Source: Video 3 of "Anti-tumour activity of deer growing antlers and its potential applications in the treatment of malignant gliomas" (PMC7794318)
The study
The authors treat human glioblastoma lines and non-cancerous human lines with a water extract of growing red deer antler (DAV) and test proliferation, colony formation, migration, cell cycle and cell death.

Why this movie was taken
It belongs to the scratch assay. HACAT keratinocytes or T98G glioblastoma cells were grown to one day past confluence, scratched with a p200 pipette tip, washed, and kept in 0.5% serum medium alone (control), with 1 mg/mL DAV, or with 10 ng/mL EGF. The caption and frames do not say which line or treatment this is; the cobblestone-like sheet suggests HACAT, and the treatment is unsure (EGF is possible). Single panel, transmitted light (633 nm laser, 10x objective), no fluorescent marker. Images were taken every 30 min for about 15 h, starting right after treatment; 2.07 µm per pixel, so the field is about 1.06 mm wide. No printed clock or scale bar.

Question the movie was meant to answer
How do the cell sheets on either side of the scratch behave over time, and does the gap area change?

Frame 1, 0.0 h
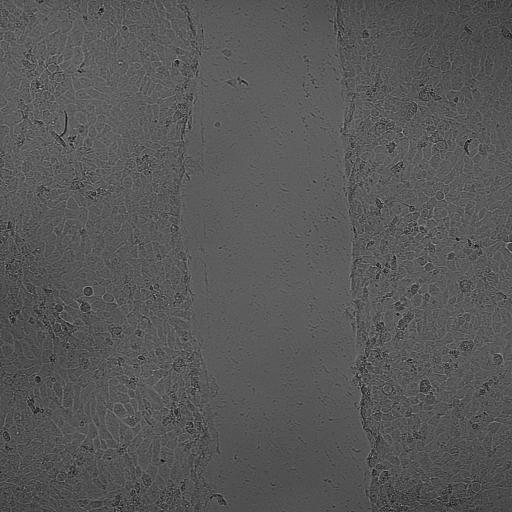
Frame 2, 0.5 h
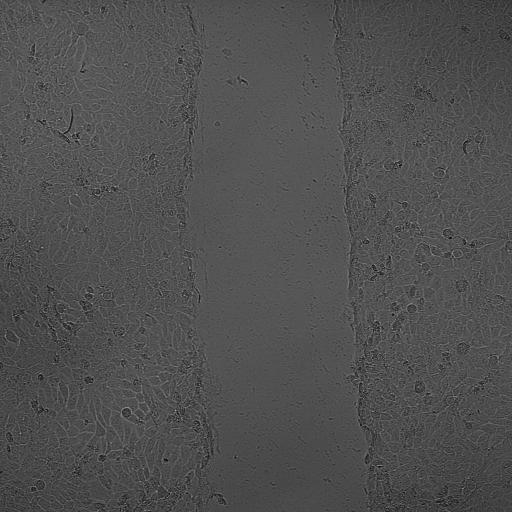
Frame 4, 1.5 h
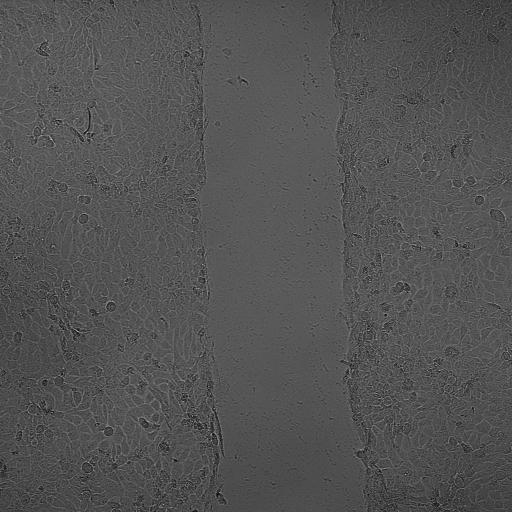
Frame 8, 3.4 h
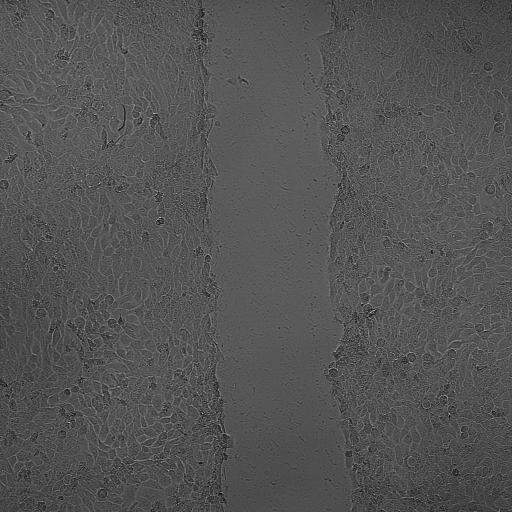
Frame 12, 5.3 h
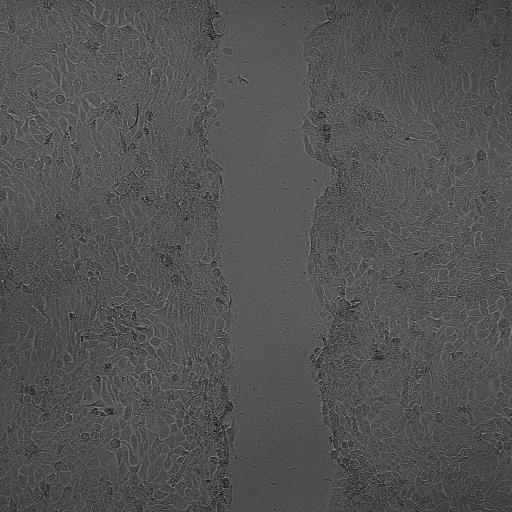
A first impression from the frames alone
A free edge that moves more slowly than its own interior for about 9 h, while the interior speeds up. Frames (tracked in the notes): cells 150-330 µm back moved about 50-60 µm in intervals when the margin gained only 10-30 µm, and inflow rose over the first hours. In the leader-pulled picture the edge is fastest and activation spreads inward with delay; here the order is reversed. Pressure release alone should decay. Inference: followers crawl actively toward the wound behind a rim that resists. HACAT sheets can crawl collectively without an edge (PMC6131553), so the scratch may only orient a flow that is already possible.

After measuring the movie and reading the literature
Skin-cell sheet flows faster than its wound edge
In five of six scratched keratinocyte sheets (three wells), cells a few hundred micrometres back streamed towards the gap about 1.4 to 2.8 times as far as the edge advanced; in the sixth they streamed away behind an almost fixed edge, and the cause was not tested.

What could not be tested comes first: no force, inhibitor, unscratched well or replicate exists here, so self-propulsion, compression and a resisting rim are inference.

The first reader saw cells behind the scratch outrun the margin, and the pixels bear this out. The supplement identifies the movie as HACAT with antler extract. In the slower, left sheet the margin gained 93 um in 8.7 h while an integrated 222-258 um of flow passed through bands 160-420 um back. The excess was 15.3 um/h, in 18 of 18 intervals; on the right 6.3 um/h, in 15 of 18. The left interior sped up from about 20 to 31 um/h. Gap debris did not drift in x; a planted gradient, larger windows and reversed time all support the measurement.

It repeats in 5 of 6 HACAT sheets from three wells, with interior path 1.4-2.8 times the edge advance. T98G, measured alike, shows the usual order, fastest near the edge, in 3 of 3 wells. The sixth HACAT sheet, control right, flows away from the gap at about 13-23 um/h behind a nearly fixed margin.

In the main movie both sides still converge at 13-14.5 h, after closure. Together with the retreating control sheet, this favours a flow of the whole sheet that the gap does not fully direct. HaCaT sheets make such a flow without a wound, at similar speed (PMC6131553).

Several measurements go against a simple version. In the first 1.5 h speed falls with distance in main left and control left, and the far bands catch up later, which looks like activation spreading inward. Control left decays to about 5 um/h and loses the inverted order after 6-7 h. EGF left starts with its edge faster, and its flow after closure ends uniformly leftward. The texture proxy for crowding is mixed in the control right sheet. Five of six sheets heading for the gap is weak evidence that the wound orients the flow.

So the observation is confirmed, and the interpretation partly supported: strict leader-pull describes these sheets poorly, but a wound-started cue remains possible, as does sliding of an upper layer.

The paper analyses gap area only. Sheet-wide HaCaT flow is known; what I did not find in print is a scratch margin lagging behind it, though one close paper's velocity plot was not viewed (PMC13290391). I call this a new case of a known kind. Its practical point is narrow: in these three wells, gap area missed much of the motion.

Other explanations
R1. Wound-started activation spreading inward (leader-pull or a ligand/calcium cue), with a rim that then lags: about 15%. For: speed falls with distance in 0-1.5 h in main left and control left. Against: edge slower than interior thereafter; control right flows away; main flow persists after closure. A wave crossing 300 um within one 30-min frame could not be seen. T98G shows the edge-fast order with the same measurement.
R2. Passive release from an over-confluent sheet: about 8%. For: one day past confluence, immediate start, control left decays. Against: main and EGF speed up for hours; control right retreats.
R3. Upper layer sliding over a slower basal layer: about 10%. For: dark mounds, one focal plane. Against: the tracked texture is the cobblestone outline. Not excluded.
R4. Artefact (drift, aliasing, focus): about 2%. Against: static debris, synthetic recovery, forward-backward agreement, opposite directions within one field.
Chance orientation: five of six sheets towards the gap is not significant if sides are independent (about 0.11 one-sided), and one well was filmed per condition.

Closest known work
NEAREST: PMC6131553 (Lang 2018; passages opened). HaCaT sheets make long-range, EGFR-dependent, self-propelled collective flow without a wound, mean peak 37 um/h. Same: cell line, speed range, sheet-wide flow. Differs: no wound edge; starvation then serum, peak at 8-16 h. Left as new: the lag of a scratch edge behind such a flow, and one sheet flowing away from its wound.
PMC13290391 (HB-EGF, expanding HaCaT sheets; passages opened): velocity, traction and stress against distance, traction highest at the edge, bulk under tension. Its velocity plot was not viewed, so it could contain the same or the opposite speed order.
PMC13404738 (MEC1 gap closure preprint; passages opened): fronts pushed by compressive stress from behind, driven by growth; other cells, stencil gap, no lagging front in the passages read.
PMC6764804 (HaCaT fence assay; passages opened): edge cells larger than bulk; no velocity profile in the passages read.
PMC6110746, PMC4109844, PMC5990758: search abstracts only, not opened; followers elect leaders, and backward-travelling waves.

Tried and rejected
Phase-correlation drift check crashed, replaced by NCC on gap debris. Texture scale is a weak crowding proxy: it falls at most distances and gave mixed results in the control right sheet. The 0-40 um bin is poorly sampled. T98G segmentation failed late in Video 6, so only the trend with distance is used. EGF speeds approach the 51 um/h search limit; a wider search gave the same values. Withdrawn from my first version: 'two to three times' for all sheets (true of main left and EGF right only), 'no inward delay', and continued convergence in EGF to the end.

